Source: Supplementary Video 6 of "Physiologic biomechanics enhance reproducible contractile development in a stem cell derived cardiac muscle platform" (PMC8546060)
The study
The authors grow heart muscle cells made from human induced pluripotent stem cells (iPSC-cardiomyocytes) on soft silicone (PDMS). They compare cells confined to printed fibronectin rectangles, which form small multicellular muscle strips, with single patterned cells and with standard unpatterned cultures, and measure structure and contraction in each.

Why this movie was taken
It shows the standard, unpatterned culture, the comparison condition for the patterned strips. The cells are live and joined to neighbours, with no printed pattern to set their shape. Red is SiR-actin, a cell-permeant dye for F-actin, used here to mark the myofibrils (the contractile fibres). There is one panel and one channel, with no drug treatment mentioned. Live imaging in the study was done at 37 °C and 5% CO2. No clock or scale bar is visible in the frames supplied, and the frame interval, cell line and magnification of this movie are not stated. The standard cultures measured in the paper were on 8 kPa PDMS, but the substrate is not given for this movie.

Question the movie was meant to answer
How are myofibrils arranged in an unpatterned culture, and how do they move in different parts of the field over time?

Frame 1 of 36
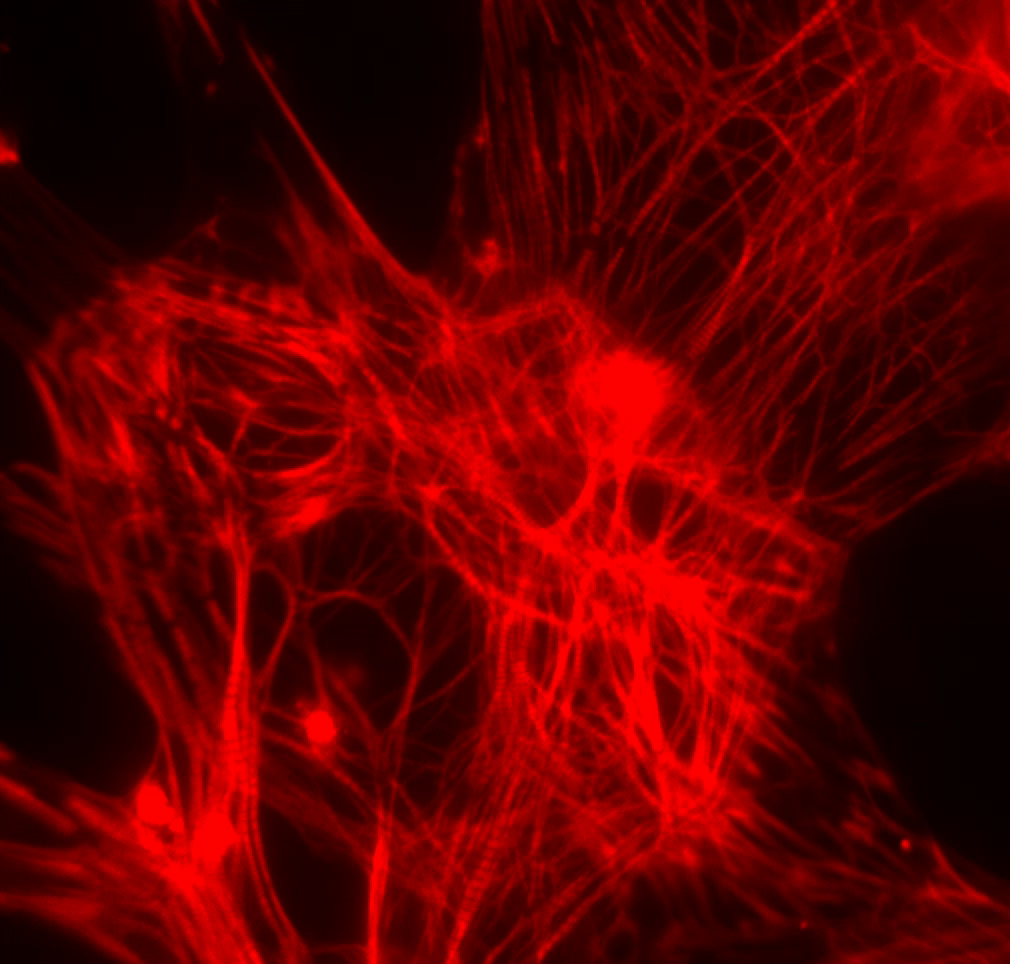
These human iPSC-cardiomyocytes form a connected sheet in which each cell builds its own myofibrils, chains of sarcomeres where myosin pulls on actin thin filaments anchored at Z-discs. In cardiomyocytes generally, an action potential releases calcium, calcium frees actin for myosin, and the sarcomeres shorten. Gap junctions spread the signal, while adherens junctions and substrate adhesions carry the force. Here no printed rectangle gives the cells a shared axis, so the movie asks how myofibrils organise themselves and whether different regions move alike.

At this moment the cells share no common alignment. SiR-actin shows fine cross-banding, the mark of sarcomeres, along bundles in the lower central cells, and those bundles run roughly parallel only locally. Neighbouring fibres cross, curve around actin-poor areas or converge on dense nodes, probably adhesions or cell–cell contacts where tension is collected. The broad cell above and beside the cluster holds a thinner, criss-crossed network with less obvious banding; because the dye binds all F-actin, some of this could be stress fibres, immature myofibrils or a non-muscle cell. Inward-curving edges beside cell-free gaps suggest resting tension. The intense rounded mass is probably thick or rounded-up cell material. One frame cannot tell whether the cells are relaxed or contracting.

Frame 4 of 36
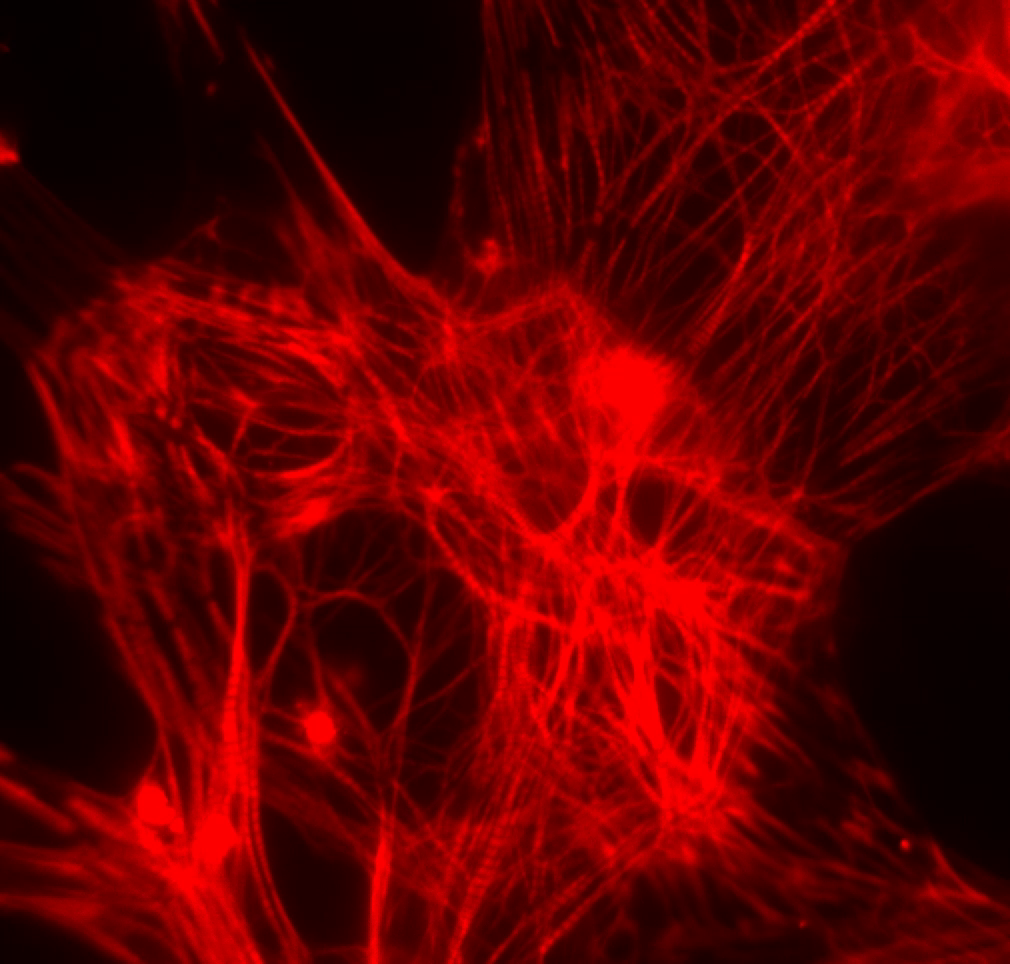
The sheet starts a contraction, and it starts in several regions at once. The myofibrils are still until frame 2, then move abruptly, and by frame 4 more than half of the actin-rich area has shifted. The short banded fibres beneath the curved fibre shorten by about 6%, the lower part of the cluster by about 3%, and the broad neighbour's fibres by 1–2%. Sarcomere shortening in these regions is the likeliest cause, because structures move in opposite directions: the dense core goes down, the neighbour's fibres near the cluster pull away from it, and the left node moves toward the core.

The upper part of the cluster, between the actin band beside the rounded mass and the lower tip of its hanging strand, lies between these pulls. It lengthens by almost 5%, and the small actin-poor opening beside it lengthens too. Its strands are therefore being stretched, perhaps because they are weaker or not yet fully activated. The far-left bundles hardly move. A focus change could not produce shortening and stretch side by side in this pattern.

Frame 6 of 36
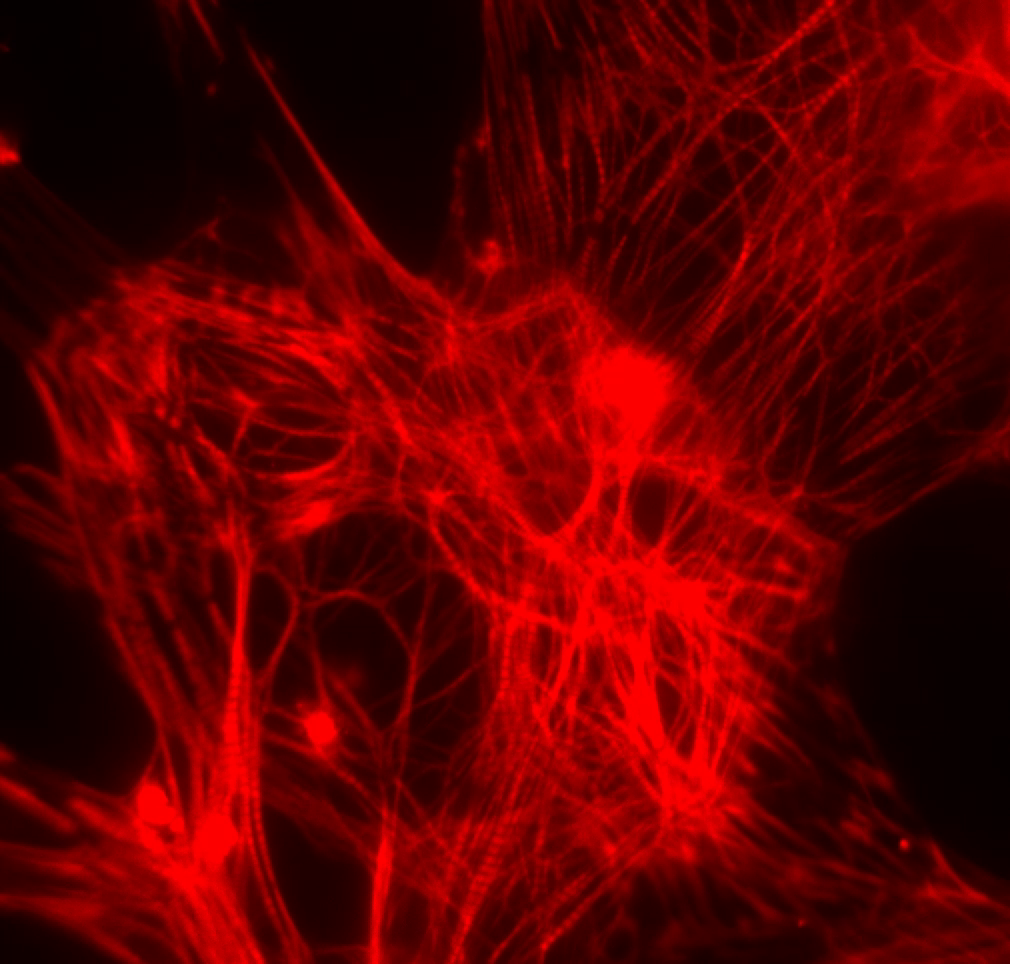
The contraction grows, and the tug-of-war inside the sheet becomes clearer. The short banded fibres beneath the curved fibre are now about 10% shorter than at the start, the lower cluster about 4.5% shorter, and the broad neighbour 2–4% shorter along its fibres. The neighbour's stroke, together with the beading visible on its thin fibres, means that much of this criss-crossed network is probably contractile myofibril rather than passive cable.

The upper cluster carries the load between them. Its span from the actin band to the hanging strand's tip reaches about 5.6% beyond its starting length, and the opening beside it about 5%. In this region the opposing pull exceeds whatever force its own myofibrils make. The left node has moved about 0.6 of a sarcomere repeat toward the core, and the strands to its left are drawn out by about 2%, so the pull is passing into the left side of the sheet. The motion is already slowing, as expected when rising elastic tension begins to balance the active force.

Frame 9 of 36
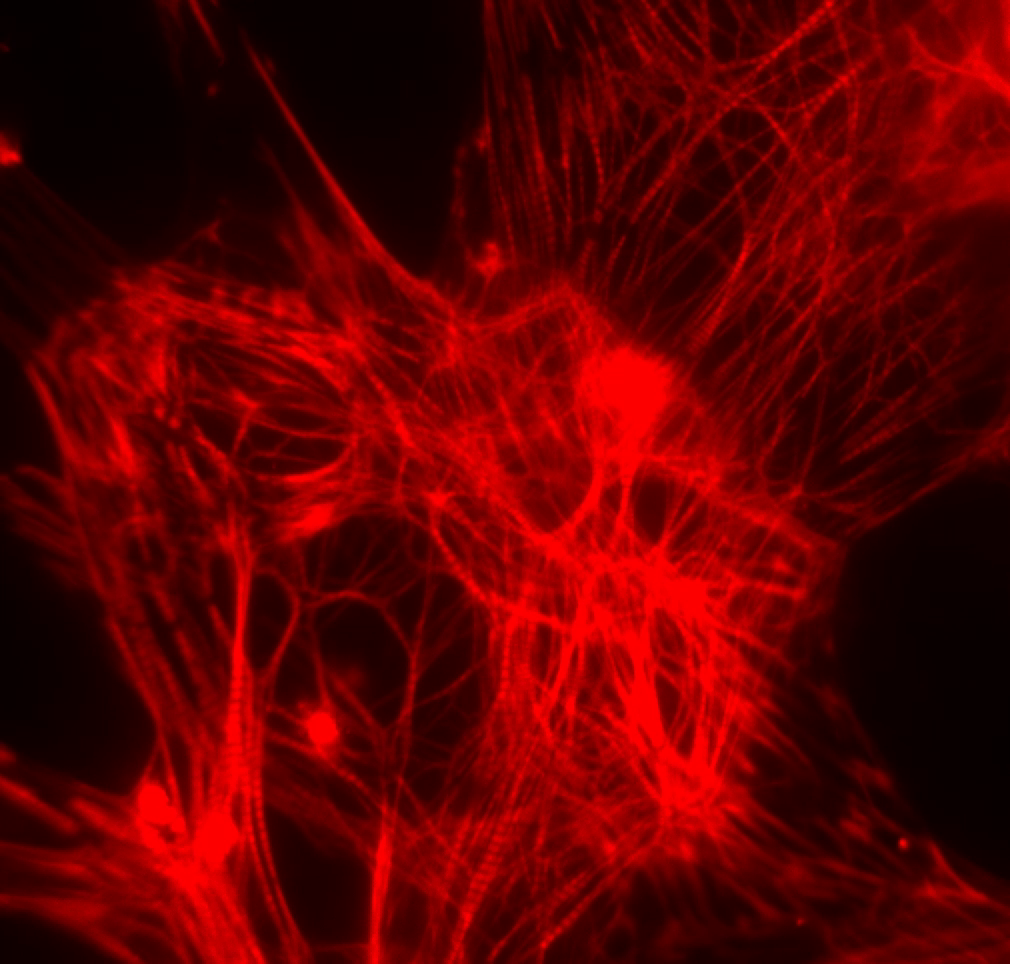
The sheet is at the height of its first contraction phase, with most structures displaced and now moving slowly. The left node reaches its greatest displacement, about 0.8 of a sarcomere repeat toward the core, and the rounded mass is drawn toward the broad neighbour. The short fibres beneath the curved fibre hold at about 10% shortening, while the neighbour and the lower cluster have just passed their shortest lengths. Structures at the far left and lower right move in opposite directions, which excludes simple stage drift.

Force is beginning to change hands. The upper cluster is still stretched but has regained some length, from nearly 6% to about 4% beyond its starting length. The cross-banded bundle at the left, which did not shorten at first, is now about 2% shorter, and the strands between it and the cluster are stretched by about 3%. The left side therefore contracts later than the neighbour and lower cluster, perhaps through later activation or slower force development. Cross-banding is readable along the curved fibre from the node, so sarcomeres are organised even where fibres bend.

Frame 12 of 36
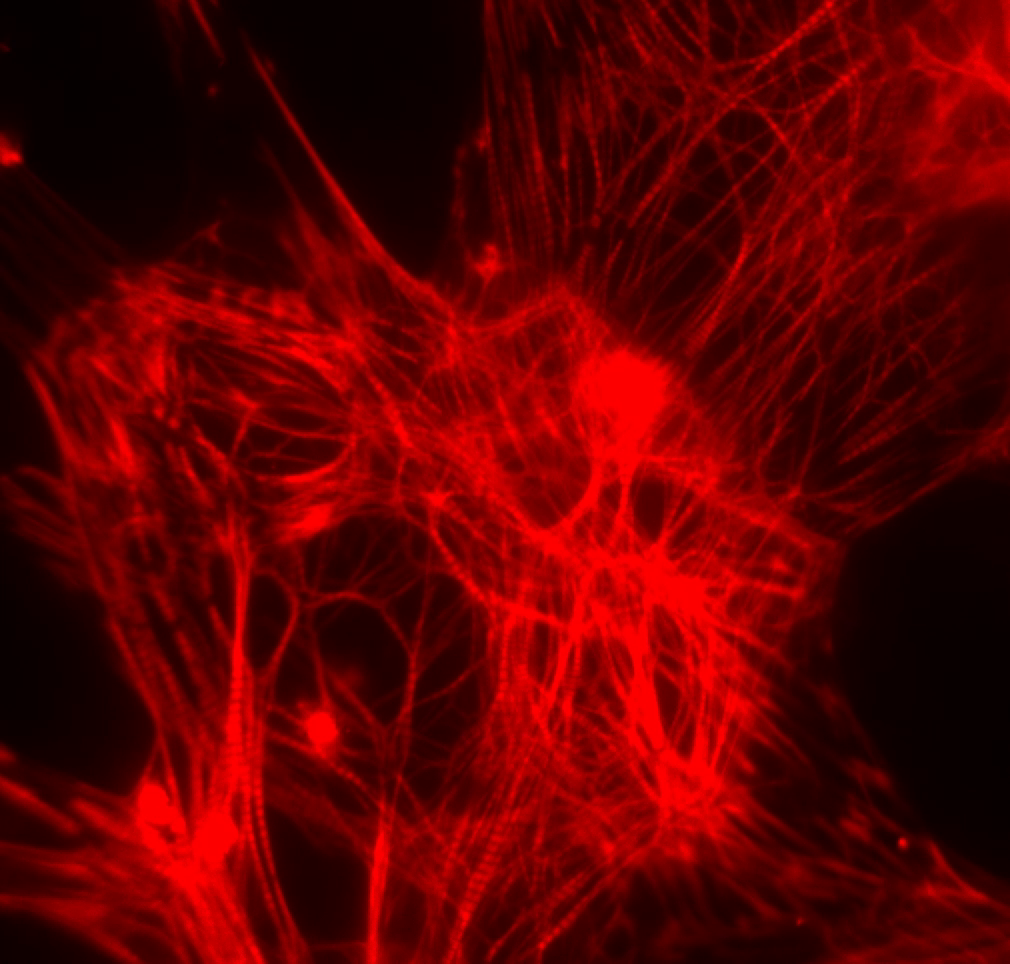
Shortening now passes from one part of the sheet to another. The fibres that contracted first are re-lengthening: the short fibres beneath the curved fibre go from about 10% to 7% shortening, the lower cluster from 4% to under 2%, and the broad neighbour is almost back at its starting length. The upper cluster shortens at the same time. Its stretch falls from about 4% to 1–2%, and the opening beside it is nearly back to its original length. This could be recoil as the opposing pull fades, active shortening, or both.

Other regions are still contracting. The banded bundle below the cluster reaches about 5% shortening, and the spacing of its cross-bands falls by a similar fraction, so the sarcomeres themselves are shortening here. The left node and core have also drawn about 4% closer. The rounded mass swings back from its lean toward the neighbour, in step with this change in the balance of pull.

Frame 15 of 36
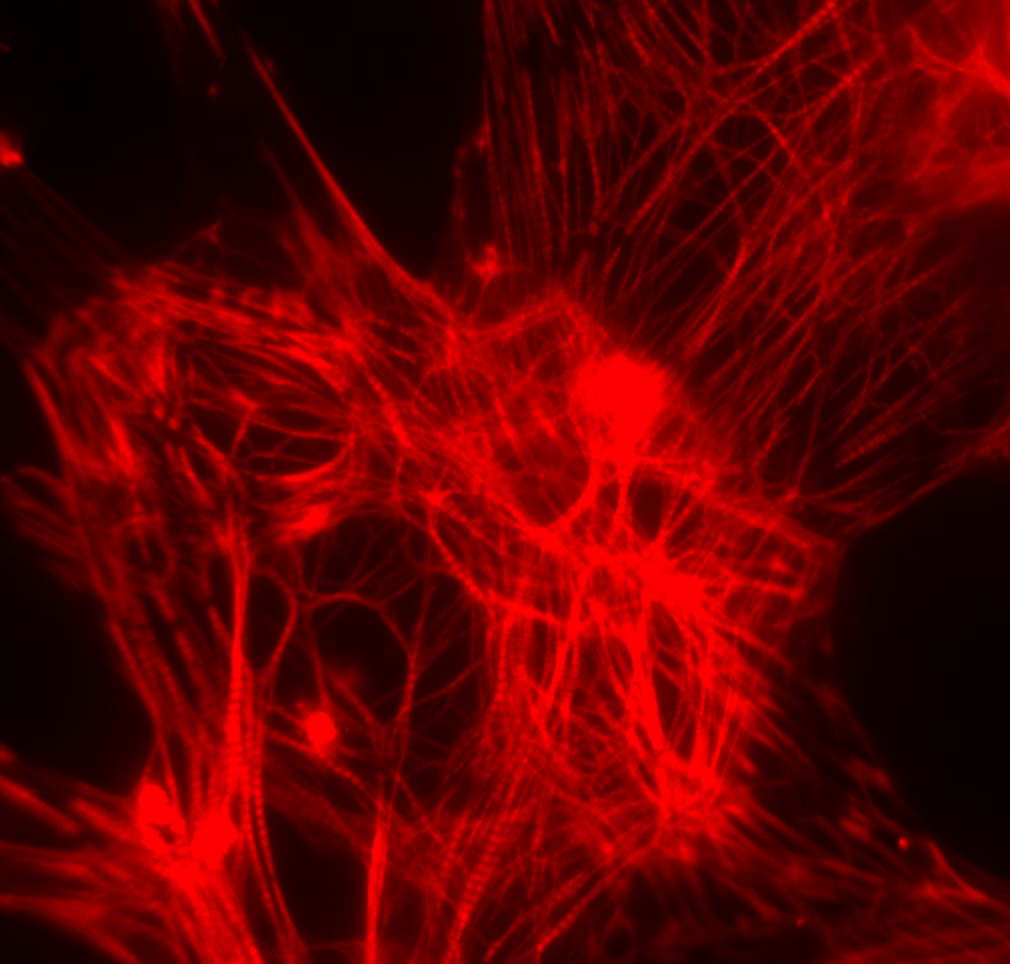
The upper cluster, stretched earlier, now contracts actively. Its span from the actin band to the hanging strand's tip passes through its starting length and becomes about 2% shorter, the opening beside it about 3% shorter, and the rounded mass and core draw together by a similar amount. Elastic recoil alone should return it to rest, not carry it steadily below rest, so myofibril shortening in this region is the better explanation. The mass now moves away from the broad neighbour, and the core moves up toward it.

The neighbour has gone the other way. Its longer fibres are now 1–2% beyond their starting length, and its edge beside the cluster is drawn toward the mass. Force therefore does cross this border. The lower cluster is back near its starting length, while the bundle below it and the banded bundle at the left are still shortened by about 5% and 3%. Different regions are in different phases of the same beat.

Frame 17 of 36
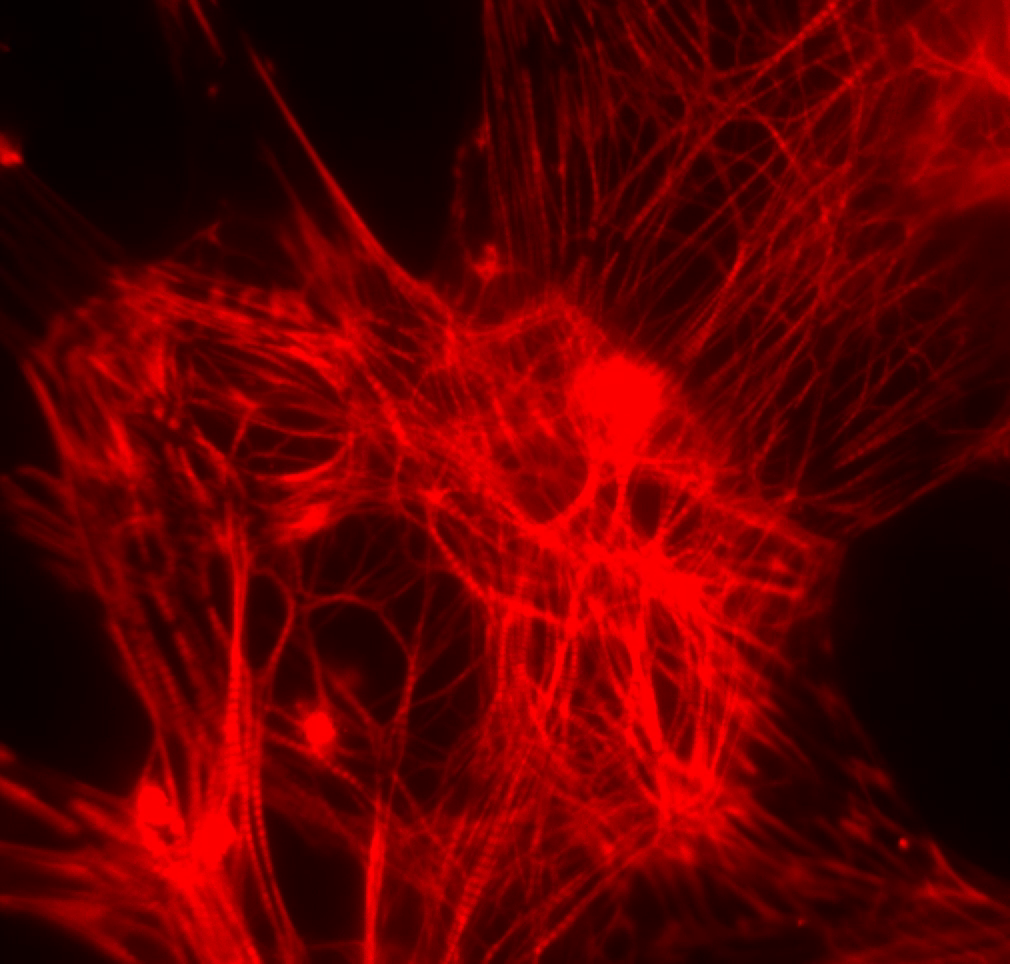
The upper cluster keeps contracting and is now the strongest shortening region in the centre of the sheet. Its span from actin band to strand tip is about 4.5% below its starting length, the opening about 5%, and the distance from left node to core nearly 5%. The rounded mass and core are pulled toward each other, and F-actin in the mass grows denser on the side away from the broad neighbour, probably from crowding as the strands shorten.

The pull is felt in regions that contracted first. The neighbour's long fibres are stretched by up to about 3%, and its border has moved toward the mass, opposite to its direction early in the beat. The lower cluster is slightly longer than at the start, and the short fibres beneath the curved fibre have nearly regained their length. At the far left, bundles are lengthened by almost 3%. These fibres are probably relaxing while the centre still contracts, so they yield rather than resist.

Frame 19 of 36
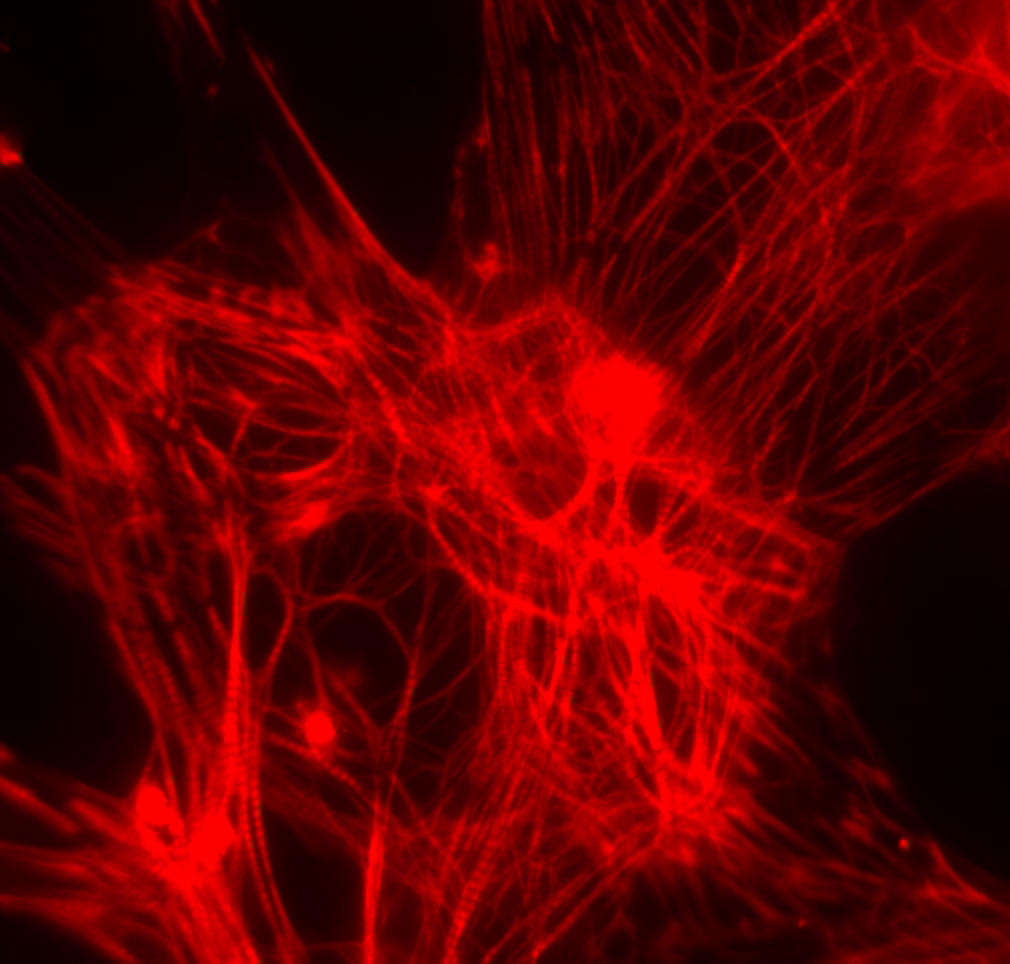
The central contraction approaches its peak and stretches the tissue around it. The upper cluster is now about 6% shorter than at the start, the opening about 7%, and the curved strand hanging from the rounded mass about 5%. That strand and the dense core have moved up toward the mass, reversing their early downward motion.

The fibres around this region lengthen in turn. The broad neighbour's long fibres reach about 4% stretch, the lower cluster and the far-left bundles about 3%, and fibres in the cluster's side facing the cell-free gap switch from shortened to stretched. The banded bundle below the cluster, which shortened by 5% earlier, is almost back to its starting length. The early roles are therefore reversed: the part that was stretched is shortening, and parts that shortened first are being stretched. One descending strand in the actin-poor area shows beading, so some of this sparse network probably has sarcomeric order, though beading alone does not prove that it contracts.

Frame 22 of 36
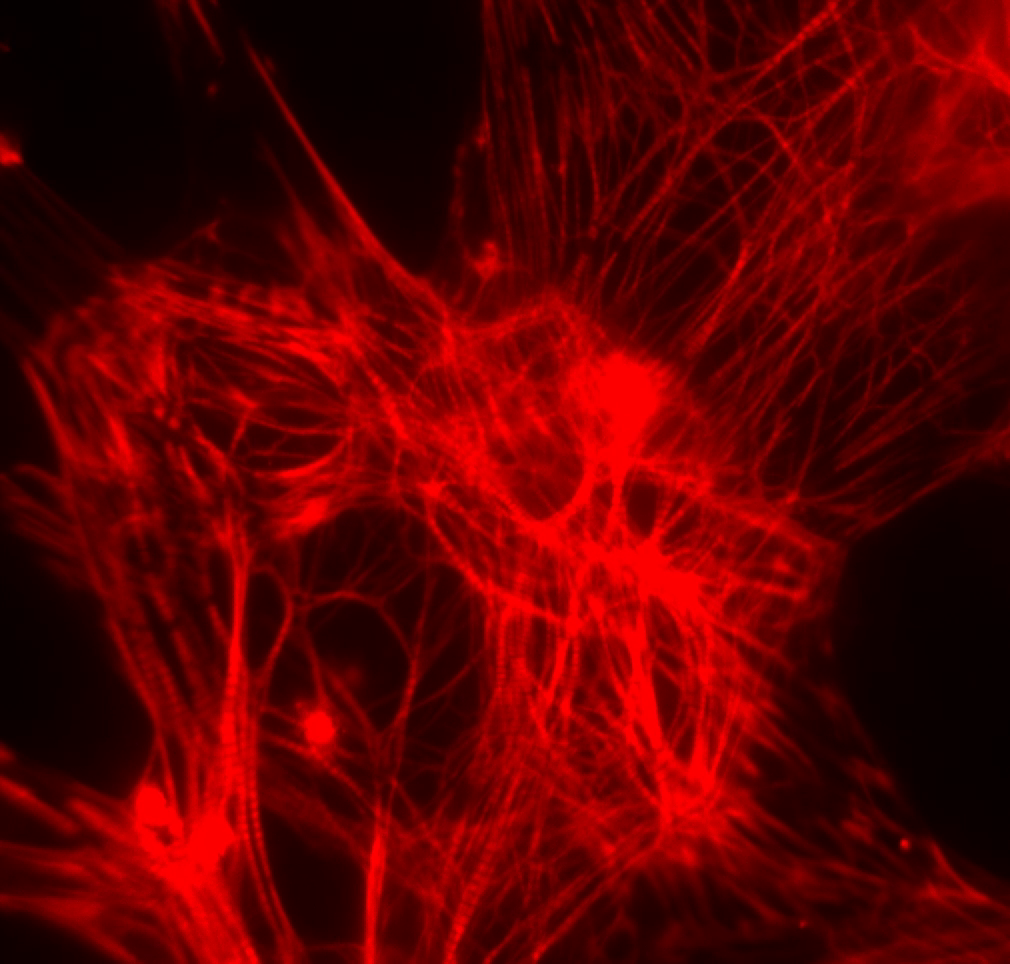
The central contraction peaks at about frame 20 and begins to release. The opening beside the upper cluster reaches about 8% shortening, and the span from actin band to strand tip eases from 6.5% at the peak to about 5%. The curved strand lags, reaching about 7% shortening by the end, so release is not simultaneous even within this small region. The broad neighbour is also recovering: its long fibres fall from about 4% to 2% stretch.

The rounded mass changes quickly here. Its side away from the neighbour becomes less dense and more fibrous, so the dense part appears to step toward the neighbour. The timing fits F-actin spreading out again as crowding tension falls, with a possible focus contribution in this thick material. The banded bundle at the left has regained its length, while the lower cluster and far-left bundles remain stretched by about 3%. The sheet is therefore relaxing region by region rather than holding still.

